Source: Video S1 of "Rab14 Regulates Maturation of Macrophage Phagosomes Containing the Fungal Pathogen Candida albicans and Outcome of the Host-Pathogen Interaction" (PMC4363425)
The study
The authors film mouse macrophages meeting the fungus Candida albicans, which can grow as round yeast or as filamentous hyphae, and ask what the host trafficking GTPase Rab14 does on phagosomes, the compartments that enclose engulfed particles.

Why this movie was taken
It shows live C. albicans in yeast form with RAW 264.7 macrophages transfected with eGFP-Rab14 (green, reports where the tagged Rab14 is). The fungus carries no stated fluorescent label and is seen by differential interference contrast (DIC). Layout: green fluorescence top left, DIC top right, merge of the two bottom left; bottom right is blank. The methods give live imaging at 37°C, one image per minute for up to 6 h, three fungal cells per macrophage; the interval and span of this clip are not stated. No clock or scale bar is visible in the frames supplied.

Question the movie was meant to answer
Where is eGFP-Rab14 in the macrophage before, during and after contact with yeast cells, and does its distribution around them change over time?

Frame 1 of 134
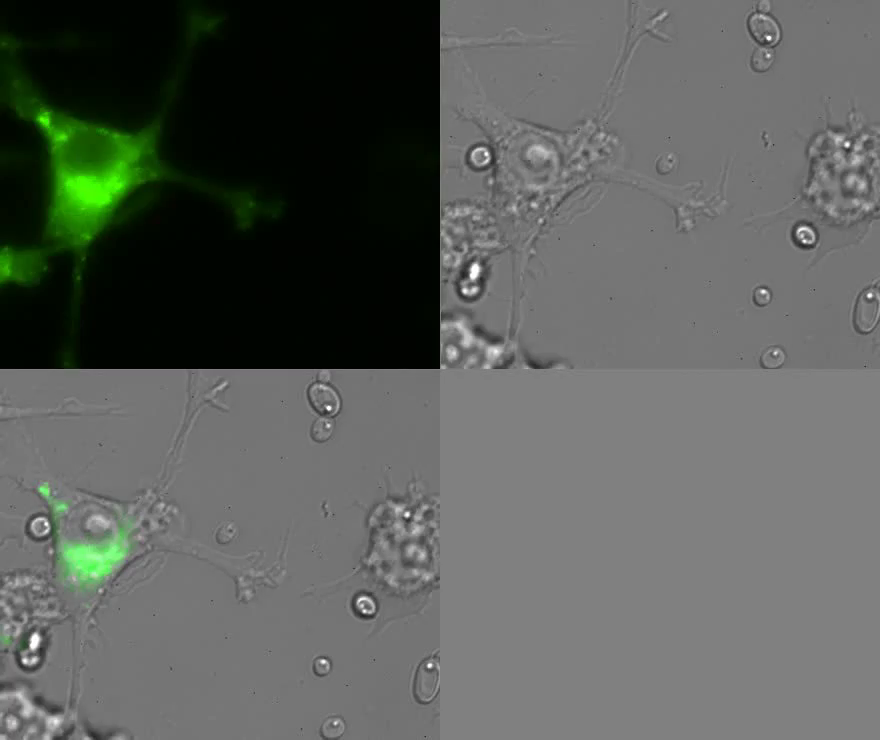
The macrophage expressing eGFP-Rab14 is spread and searching, and its Rab14 sits on internal membranes rather than around any yeast. The tagged protein is densest in a mass beside the nucleus, which is dim in fluorescence and shows a prominent nucleolus in DIC. That mass is probably Golgi and recycling endosomes, where Rab14 is known to work. Smaller puncta, likely endosomes, lie at the cell margin and along the long, branched processes, over a diffuse, probably cytosolic pool.

Rab GTPases switch between a GTP-bound, membrane-attached form and a GDP-bound form that can be extracted into the cytosol, so a compartment can gain or lose Rab14 within minutes. A macrophage binds yeast through surface receptors, wraps it in actin-driven membrane and seals it into a phagosome, which then matures by fusing with endosomes and lysosomes. In other work, Rab14 on mycobacterial phagosomes favours early-endosome fusion and delays maturation. Here the test is whether Rab14 forms a rim around yeast, and for how long.

One yeast abuts the expressing cell's flank near bright puncta, but no Rab14 rim encloses it, so it is probably still outside. Other yeasts lie free, some budding, and one sits beside a neighbouring macrophage with no detectable eGFP-Rab14, whose phagosomes could not report.

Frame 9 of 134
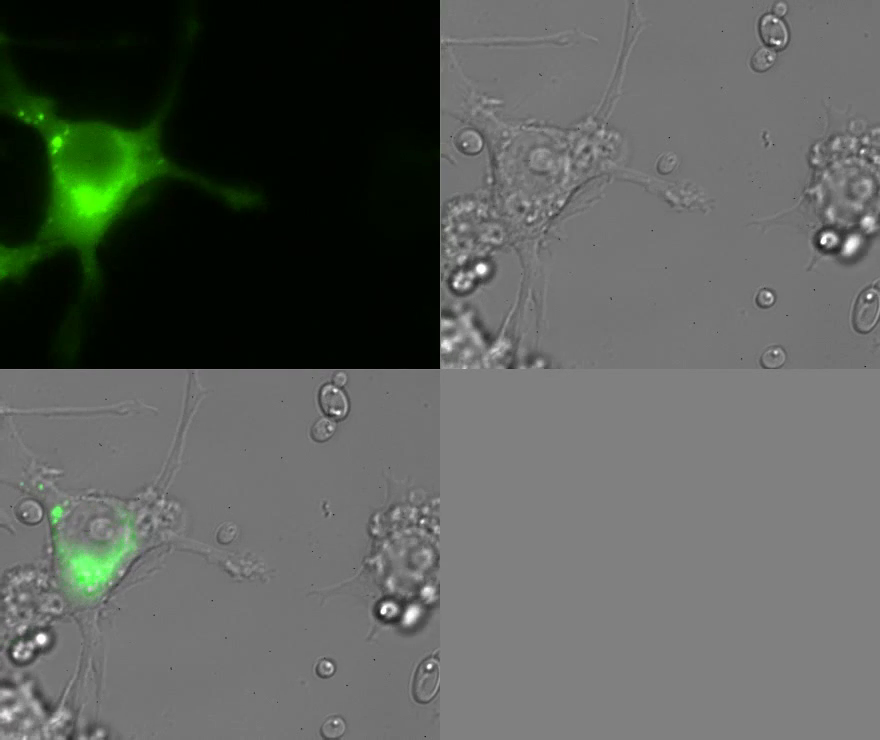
The expressing macrophage keeps reshaping its processes and moving endosomes, but has not yet recruited Rab14 around a yeast. The yeast by its flank shifts slightly outward and gains no Rab14 rim, which supports the earlier reading that it is outside and suggests no firm capture.

The large perinuclear Rab14 pool persists. At the cell's shoulder near that yeast, the elongated bright patch gives way by the middle of the interval to a compact, bright body beside the nucleus, while separate puncta later stand out in the adjoining process. Endosomes moving inward and clustering or fusing would explain this, but the frames cannot separate these from changes in focus. Without a rim, nearness to yeast alone does not show a response to it.

The long process toward the open field shortens and its branched tip narrows, while the lower process puts out a brief side ruffle and then broadens, probably through local actin turnover. A second refractile body, probably a yeast, joins the one at the non-expressing neighbour; uptake there cannot be judged.

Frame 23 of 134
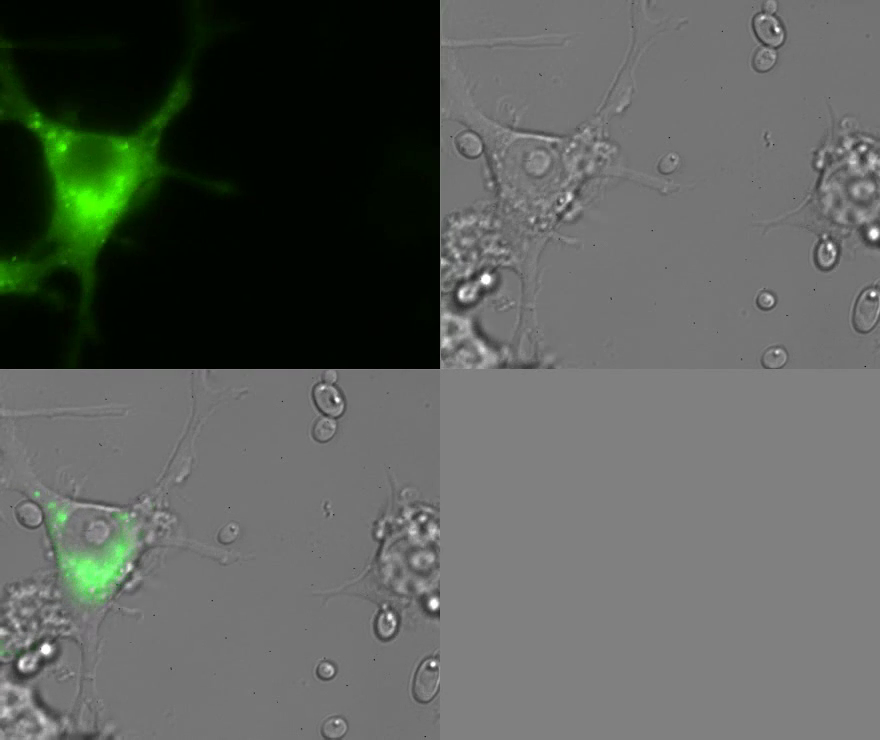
The expressing macrophage continues to search without making a visible Rab14-positive phagosome. The flank yeast stays beside the shoulder but gains no rim. Bright puncta there regroup beside the nucleus and spread along the adjoining process without settling around it, which fits ordinary endosome traffic. The perinuclear pool persists, so Rab14 has not shifted wholesale toward the fungus.

The cell redistributes its protrusions instead: the process toward the open field loses its ruffled tip and thins, while the upper process thickens near its base, fills with tagged protein and branches farther out. Local actin disassembly in one arm and assembly in another probably drive this. The thinned arm passes close to a small yeast without enclosing it. A refractile patch appears late on the lower flank, possibly a ruffle.

At the non-expressing neighbour, one yeast moves out from the cell edge, then returns close beneath it in sharper focus. It was therefore probably only loosely attached, not internalized.

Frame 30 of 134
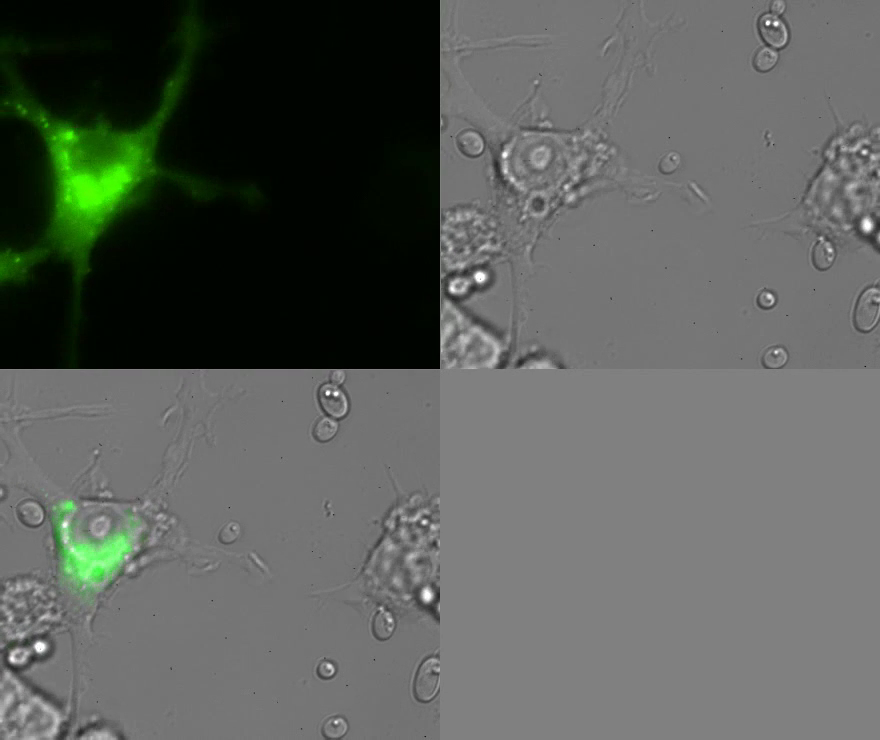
The expressing macrophage has switched back to vigorous ruffling, but still has no Rab14-rimmed yeast. The thinned arm toward the open field re-extends: tagged protein first swells its base, then appears farther out as the arm widens and regains a ruffled tip beyond the small yeast, which it does not enclose. Renewed local actin assembly, with cytoplasm flowing in behind, would explain this order. Ruffles also rise from the edge above the nucleus and along the upper process, while the lower process narrows.

The refractile patch on the lower flank gives way to a round, dark-edged body in the cytoplasm. No yeast was seen entering there, so this is probably a macropinosome, a fluid-filled vacuole made when a ruffle closes. The adjacent bright perinuclear pool prevents judging whether it carries Rab14.

Rab14 puncta shuffle between the nucleus and the flank yeast without outlining it. The neighbour's yeast again swings out and returns, strengthening the case for loose tethering.

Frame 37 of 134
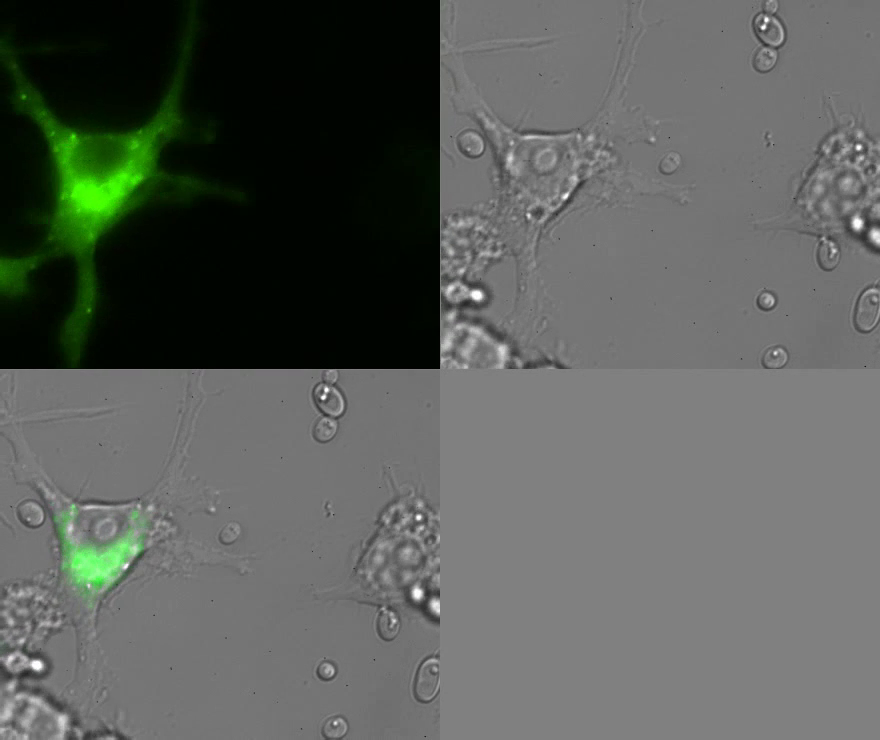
The expressing macrophage shifts its spreading again and now flanks the small yeast on two sides, but it has not captured it and no yeast carries a Rab14 rim. The lower process, a thin strand at first, thickens and fills with tagged protein, ending as a broad, ruffled lobe with a punctum inside. Meanwhile the arm toward the open field briefly gathers into a knob at its tip, then loses it and spreads a thin sheet from its base. A new ruffled protrusion leaves the upper shoulder on the yeast's other side. Local actin assembly probably drives these changes; directed pursuit of the yeast is not established.

The presumed macropinosome becomes smaller, as expected if it loses fluid and membrane while maturing, although a focus change could contribute. The bright Rab14 cluster at the shoulder beside the flank yeast persists through most of the interval, then gives way to scattered puncta without outlining that yeast. This favours mobile endosomes over a stable phagosomal coat. The perinuclear pool remains dominant.

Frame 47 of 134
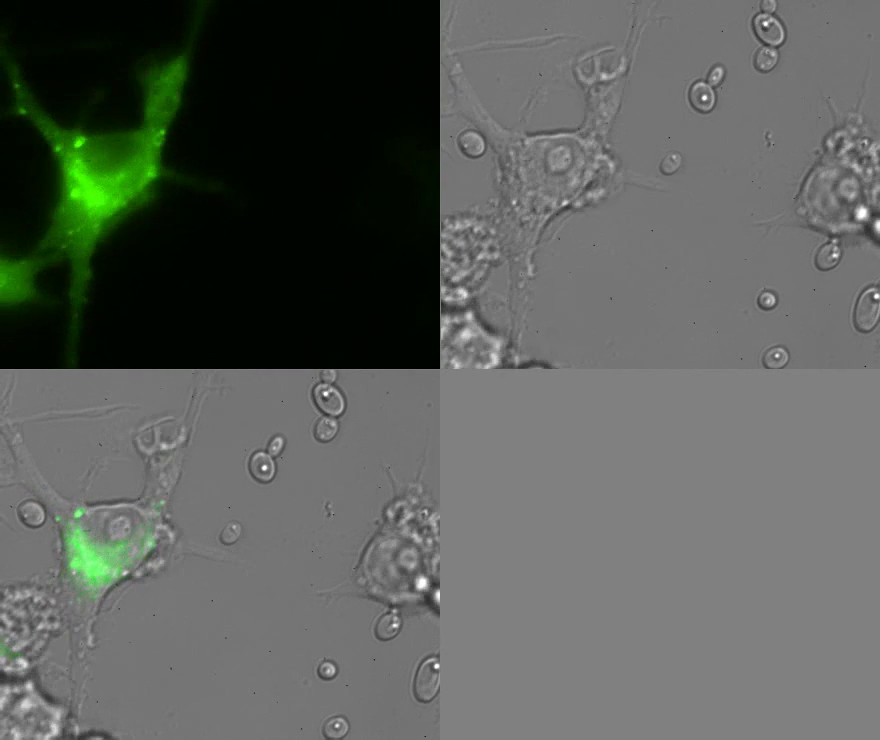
The expressing macrophage shifts its spreading from the open field into its upper process, still without a Rab14-rimmed yeast. The ruffled shoulder protrusion withdraws, the arm below the small yeast loses its basal sheet and becomes a faint strand, and the lower lobe narrows, so the cell no longer flanks that yeast on two sides. Brief ruffles rise on the lower process and flank; last, the upper process swells with tagged protein and raises a large folded ruffle. Actin probably disassembles in some arms while assembling in others. The withdrawal weakens any case for pursuit of the small yeast.

At the shoulder beside the flank yeast, a compact, very bright Rab14 body appears midway and persists. It is much smaller than the yeast and does not curve around it, so it is probably an enlarged or clustered endosome, not a phagosome.

A second expressing macrophage, cut off by the field edge, becomes active against a yeast pair lying on it. The pair loses its out-of-focus brightness and sinks among the cells, while tagged protein gathers at the same place. This may be the start of uptake, but no rim is visible there yet.

A budding yeast settles between the macrophages, untouched by either.

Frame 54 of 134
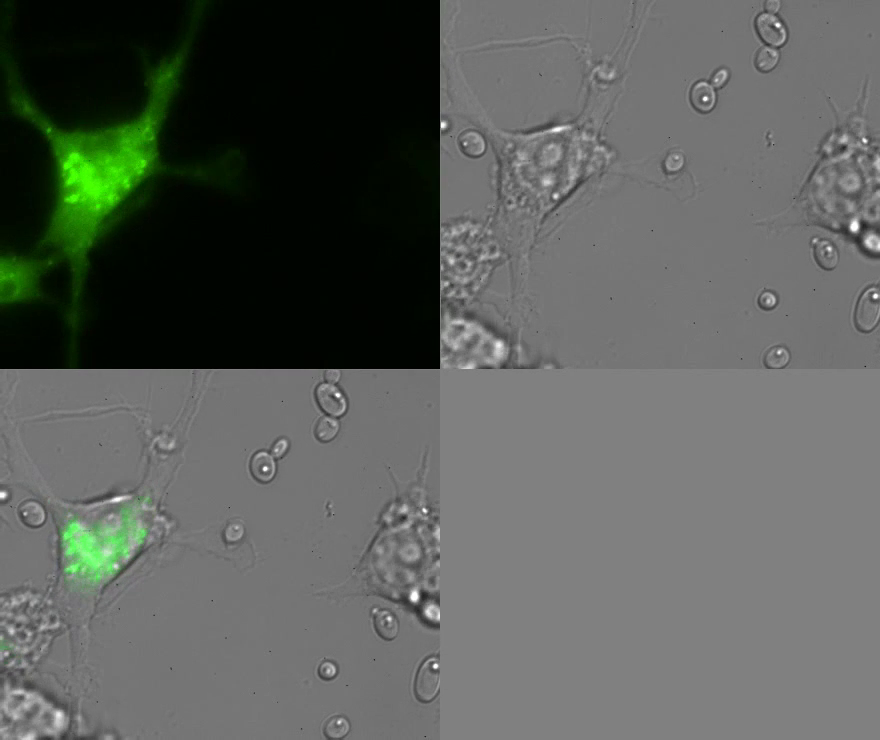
The expressing macrophage has reached the small yeast and is probably beginning to engulf it. Its arm, a faint strand until late in the interval, broadens at the tip, where a thin sheet meets the yeast. The yeast has barely moved, so the arm came to it. A faint eGFP-Rab14 ring now coincides with the yeast, the first such outline in this cell. It may be Rab14 on a forming cup or new phagosome, or tagged cytosol in membrane folded around the yeast; sealing cannot be judged. The arm's return means its earlier withdrawal was no evidence against capture.

The perinuclear pool resolves into many discrete Rab14 bodies spread toward and over the nucleus, while rounded vacuole-like bodies appear there in DIC. Endosome redistribution is plausible, but a focus shift could contribute. The large upper ruffle folds up, then collapses. The flank yeast still lacks a rim.

In the expressing cell cut off by the field edge, a faint Rab14 rim appears around a dark, yeast-sized round interior, where one of the paired yeasts had lain. That cell has therefore probably engulfed a yeast, although its crowded cytoplasm hides the contents in DIC.

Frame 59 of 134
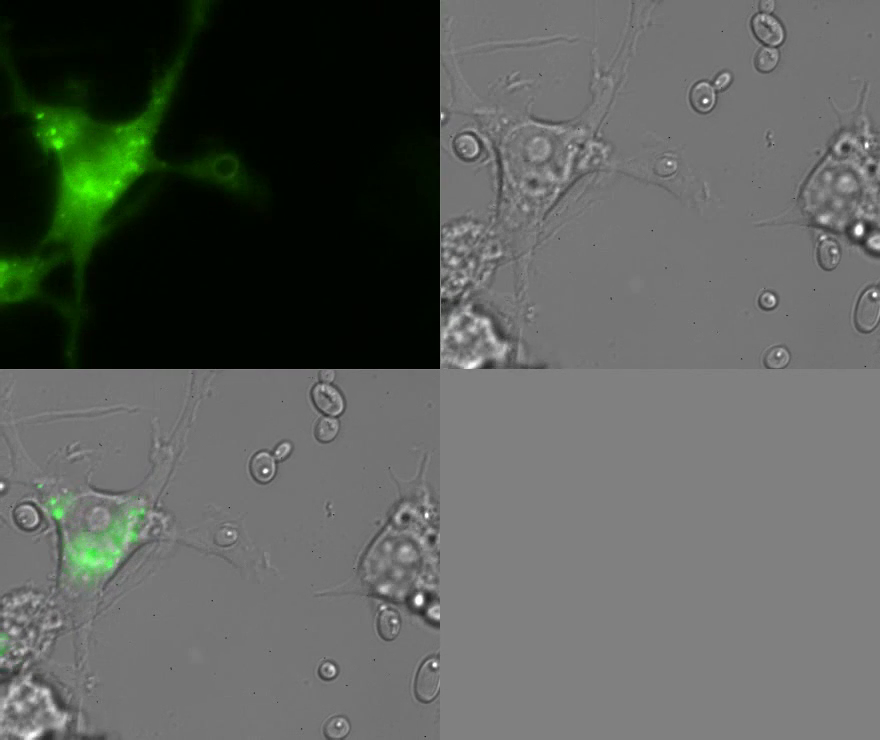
The expressing macrophage has now very probably engulfed the small yeast, and eGFP-Rab14 marks the compartment around it. The faint outline strengthens steadily into a complete, nearly even ring brighter than the surrounding arm. Meanwhile the arm fills with tagged protein and spreads a sheet well beyond the yeast, which loses its crisp dark edge in DIC, as expected once cytoplasm surrounds it, and shifts slightly toward the cell body. The ring's contrast over the arm favours Rab14 on a new phagosome membrane over cytosol alone, although folded membrane and a focus change could add to it, and sealing remains unproven. No bright endosomes are seen docking there, so Rab14 may arrive from the cytosolic pool or on vesicles too small to resolve.

At the opposite shoulder, ruffles rise and a lobe spreads beside the flank yeast, with large Rab14 puncta moving into it; in DIC a dark crescent of cell margin now cups the yeast's inner side. That yeast still has no rim, so local endosomes alone do not produce one. The perinuclear bodies merge into a smoother pool below the nucleus, partly perhaps through focus.

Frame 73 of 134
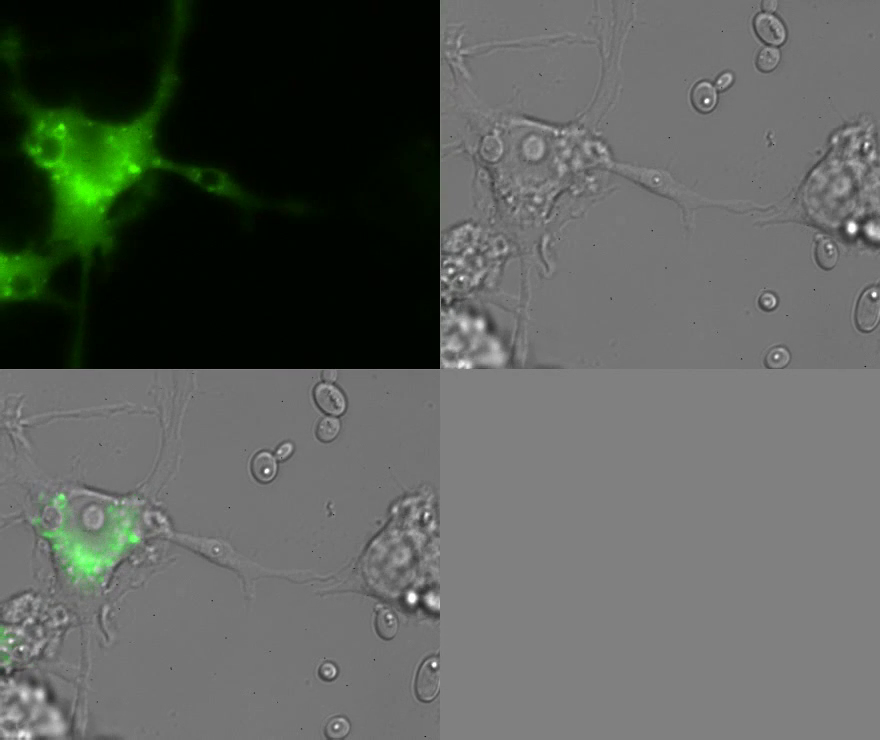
The expressing macrophage now engulfs the flank yeast too, and its new compartment quickly becomes outlined by eGFP-Rab14. Faint cell margin first wraps the yeast while bright puncta line its cell-body side; a complete, strong ring follows by mid-interval. The yeast then sits deeper in the cell, beside the nucleus, and has lost its dark edge. The lobe seen at frame 59 was therefore probably the start of this uptake. The puncta thin out as the ring brightens, so endosomes may supply membrane and Rab14, though recruitment from cytosol is equally possible.

Both rims later change texture. The small yeast's ring brightens further and is most even from about frame 61 to 66, then dims, thins and is flanked by discrete puncta. The flank yeast's ring ends uneven and studded with bright bodies, standing out less because the cytoplasm around it is now nearly as bright. Docking endosomes, or Rab14 leaving the phagosome membrane, could explain this, but focus may contribute.

Around the small yeast, the arm narrows, puts out a side branch that retracts, and extends a thin strand to the neighbouring macrophage, without releasing its cargo.

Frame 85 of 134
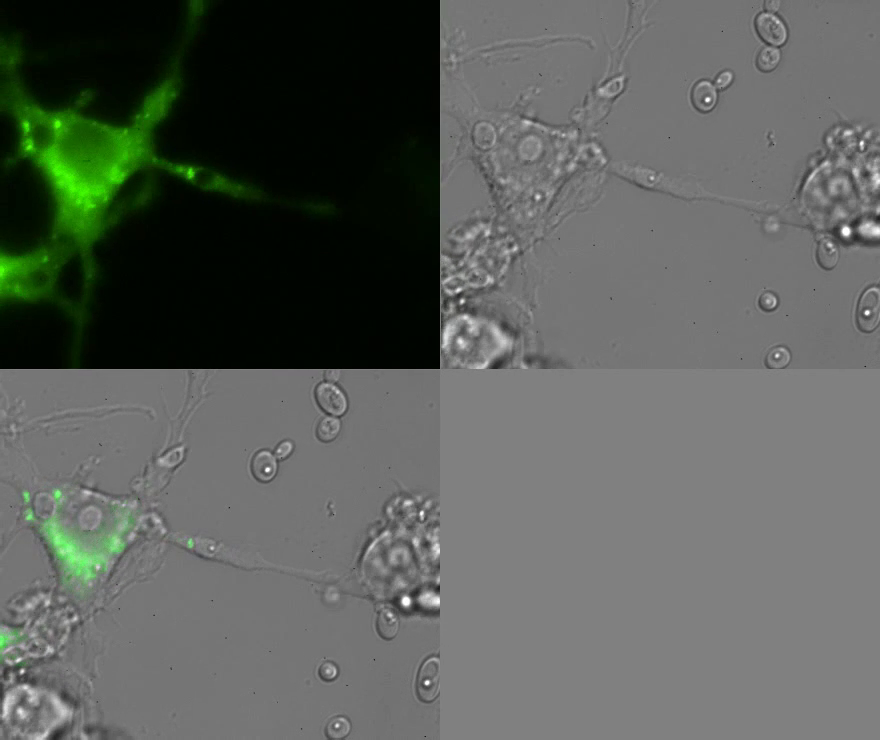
The expressing macrophage is now losing its continuous eGFP-Rab14 rims while both yeasts stay inside, which favours transient Rab14 occupancy of these phagosomes. Around the flank yeast, the uneven rim and its adjoining bright, some ring-shaped bodies persist through mid-interval. They then break into separate puncta at the edges of a dark yeast-shaped gap. Rab14 is probably being extracted to the cytosol or retrieved on budding membrane as the phagosome matures. The puncta stay sharp, so defocus alone is an unlikely explanation, but without a maturation marker the stage is unknown.

At the small yeast, Rab14 puncta gather at the arm's neck, line up along it, and end clustered on the phagosome's cell-body side. The outline there does not vanish; it becomes steadily less even, so that a few bright bodies dominate a weak edge. This order favours endosomes delivered from the cell body, probably along microtubules; docking or fusion cannot be resolved.

The arm keeps extending toward the neighbour while retaining its cargo. Late on, the upper process swells with tagged protein around a refractile fold, probably a ruffle, since no yeast-shaped gap appears there.

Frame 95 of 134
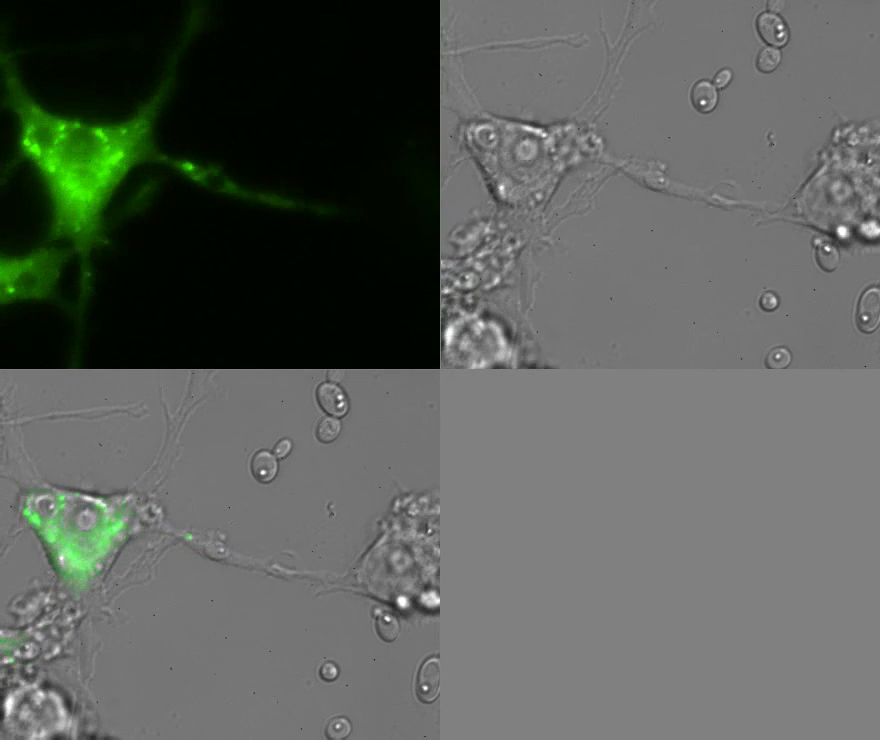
The expressing macrophage holds both yeasts, but Rab14 behaves differently on their two phagosomes. Around the flank yeast, no smooth, even rim returns. Bright puncta crowd the edges of the dark gap, which looks smaller and less dark by the end, and more puncta appear over and around the nucleus. Endosomes gathering at a maturing phagosome would fit, though a focal shift could also narrow the gap.

At the small yeast, a refractile ruffle folds over the arm early in the interval, and a thin, closed Rab14 outline becomes clear beneath it with a bright body at its cell-body pole. The signal rises over the yeast and in the surrounding arm as well as at the outline. Tagged cytosol in folded membrane can therefore explain the brightening, and a fresh return of Rab14 to the phagosome is not shown.

The ruffle next rises tall from the arm, then collapses, while the outline breaks into puncta and an uneven edge and tagged protein refills the strand toward the neighbour. Actin assembly probably draws cytosol in around the yeast and then lets it flow onward. The upper process's fold collapses and the process thins, confirming it was a transient ruffle.

